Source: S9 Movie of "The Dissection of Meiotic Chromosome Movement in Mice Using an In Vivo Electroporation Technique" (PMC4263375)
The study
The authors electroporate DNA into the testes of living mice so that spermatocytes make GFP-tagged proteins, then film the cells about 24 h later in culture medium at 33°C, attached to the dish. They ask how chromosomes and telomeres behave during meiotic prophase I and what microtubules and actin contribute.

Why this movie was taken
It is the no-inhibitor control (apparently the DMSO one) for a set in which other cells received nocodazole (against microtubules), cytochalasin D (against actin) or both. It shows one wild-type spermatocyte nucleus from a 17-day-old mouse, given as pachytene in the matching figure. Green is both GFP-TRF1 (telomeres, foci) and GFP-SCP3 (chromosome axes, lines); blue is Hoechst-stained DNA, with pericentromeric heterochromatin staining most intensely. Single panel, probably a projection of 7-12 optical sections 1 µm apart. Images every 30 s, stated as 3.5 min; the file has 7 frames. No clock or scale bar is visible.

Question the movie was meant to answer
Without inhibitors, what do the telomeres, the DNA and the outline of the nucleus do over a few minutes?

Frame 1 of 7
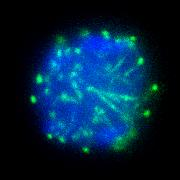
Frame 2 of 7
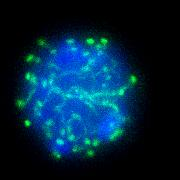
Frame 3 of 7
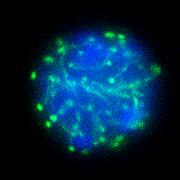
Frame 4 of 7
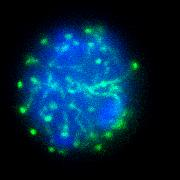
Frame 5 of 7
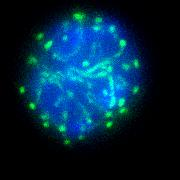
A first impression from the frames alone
One heterochromatin mass travels persistently round and then inward through the whole film, outrunning its neighbour. The notes measured single intervals; the cumulative path is more striking. By eye, relative to the nuclear centre, the flank mass moves anticlockwise in every interval. It goes from near the bottom of the nucleus to slightly above the equator, roughly 60 degrees from frame 2 to frame 7 and more if the frame 1 match is right. The lower mass turns only about 20 to 25 degrees from frame 2 to 7 and stays on the rim. The flank mass first keeps its radius (frames 2-4), then moves to roughly half that distance from the centre (frames 5-7), so it probably passes onto an upper or lower surface. No single in-plane turn explains both masses. Either chromosome territories slide past one another, or a rigid nucleus rotates about an axis tilted into the plane. Persistent one-way travel of a pericentromeric cluster would differ from random back-and-forth telomere motion.

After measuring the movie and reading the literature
Turning nucleus carries a DNA clump, already plotted
In one mouse sperm-forming cell a bright DNA clump swings round the nucleus and then inward over about three minutes; the authors already drew this clump's path in Figure 6A and call such motion rotation of the whole nucleus, and whether neighbouring clumps also slide past each other cannot be settled from the flattened images.

In a pachytene mouse spermatocyte the chromosome ends are tied to the nuclear envelope and pulled by microtubules, so the contents are stirred and the nucleus turns. The first reader saw one Hoechst-bright pericentromeric mass travel round and inward ahead of its neighbour, and asked whether territories slide or a rigid nucleus turns about a tilted axis. The direct test needs the unprojected stacks, which are not available, and my indirect test gave a divided answer.

The motion is real but overstated. In this one cell the flank mass turns anticlockwise by 60 degrees over the film, but 40 from frame 2, in 5 of 6 intervals, with most of it in two. Its projected radius falls to about two thirds, and it does not pass the equator. The lower mass turns 49 degrees (24 from frame 2) on the rim.

No in-plane turn explains this (9.7 px). A rigid turn in three dimensions fits the three strongest masses to 1.8 px, which 1 of 40 sliding simulations matched. But the test is weak (36 measurements, 21 parameters). Against it, the same rotation mispredicts two weaker patches by 7-9 px, and five patches together fit only to 4.2 px. Rigid simulations need about 4 px of noise for that, more than I measured (0.3-2.8), and 3 of 30 sliding simulations did as well. An upper-right patch hardly turns at all. Either these faint patches are mislinked at 30 s, the outline deforms, or masses do shift relative to one another. I cannot choose. Rotation remains the likeliest main cause of the flank path, because most patches turn together in the first interval.

Among five other movies, one cell each, three masses in S1 all turn clockwise, by 84, 68 and 33 degrees, again unequally and poorly fitted by a rigid turn. S4 and cytochalasin S11 move but give mixed tracks. Two nocodazole cells turn little, though one inner mass drifts 25 degrees. That agrees with microtubule dependence in the paper; cause was not tested in this cell.

The source paper already contains the finding. Figure 6A marks this very mass in all seven images, confirming the frame 1 match, and draws its path. The text describes unidirectional rotation of the entire nucleus superimposed on random telomere movement, which allows for imperfect rigidity. PMC6096571 separates rotation from internal movement and finds that spermatocytes wiggle, which suits the stalls here. The figure labels the last image 3:30 after 2:30, so the last interval may be a minute.

What is left is the unequal turning of several masses: unreported in the passages read, seen in one or two cells, and undecided.

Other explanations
Shares overlap, since rotation and sliding can coexist.
1. Real relative sliding of pericentromeric masses on top of rotation: about 35%. For: 5-patch rigid misfit 4.2 px, S1 misfit 4.3 px, upper-right patch that stays put while others turn. Against: the two patches that cause the misfit are weak and diffuse, and 3 strong masses do fit. Simulated extra flank slides of 40 degrees give 2.3-5.6 px in 8 of 8 runs and 20 degrees 1.74-4.75, against the real 1.77, so a large flank slide is disfavoured relative to lower and top only.
2. Mislinked or replaced patches (different clusters entering view), for the weak patches and the top mass at 5-6: about 50% for at least one of these; about 5% for the flank mass, which is the brightest or near-brightest patch and marked identical by the authors.
3. Nuclear deformation or centre error: contributes a few px; the outline changes visibly and frame 5 to 6 shifts the centre about 27 px. Alone it cannot give a 60 degree turn (under 5%).
4. GFP bleed-through or display scaling: half-green subtraction was among the variants behind the 0.3-2.8 px SD; under 3%.
5. Passive turning of a loose cell: dishes were coated with Cell-Tak; cell outline not visible; about 7%.

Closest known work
- PMC4263375 (source; passages read, Figures 3, 6 and S5 viewed): same cell, mass and trajectory; rotation of the entire nucleus plus random telomere movement. Left as new: only the unequal turning of several masses and the tilt.
- PMC6096571 (opened): nearest other paper. Mouse pachytene spermatocytes and zygotene oocytes in tissue; separates rotation of the nucleus from SC movement inside it, cumulative in-plane rotation; oocytes turn long one way, spermatocytes wiggle (6 spermatocytes). No heterochromatin masses, no tilt.
- PMC13522668 (review, passages read): global rotation of the meiotic nucleus in some species.
- PMC11252379 (abstract only): Arabidopsis meiotic centromeres move rapidly and in an uncoordinated way, a precedent for independent movement, in a plant.

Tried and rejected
- My own first conclusion, that a rigid 3D turn is enough (85%): lowered after adding the other patches.
- Rigid in-plane rotation plus translation: 9.7 px, 8.3 for frames 2-7.
- Two-mass 3D fit: 0.46 px but 20 parameters for 24 observations; not used.
- 6 patches in frames 1-5: 3.0 px; 5 without upper right: 2.7; 5 patches in frames 5-7: 2.4; none decisive.
- First-reader claims of every-interval motion, about 60 degrees from frame 2, half radius, past the equator: rejected.
- Automatic S1 tracks: +239 through the centre and -5 on one rim mass; replaced by seeded tracking, where the left mass is a cluster that changes shape and may split.
- S11 left track (+73) steps by up to +45 and -35 between frames, probably mixing two masses.
- Telomere foci were not fitted: 30 s is too long to match them reliably.

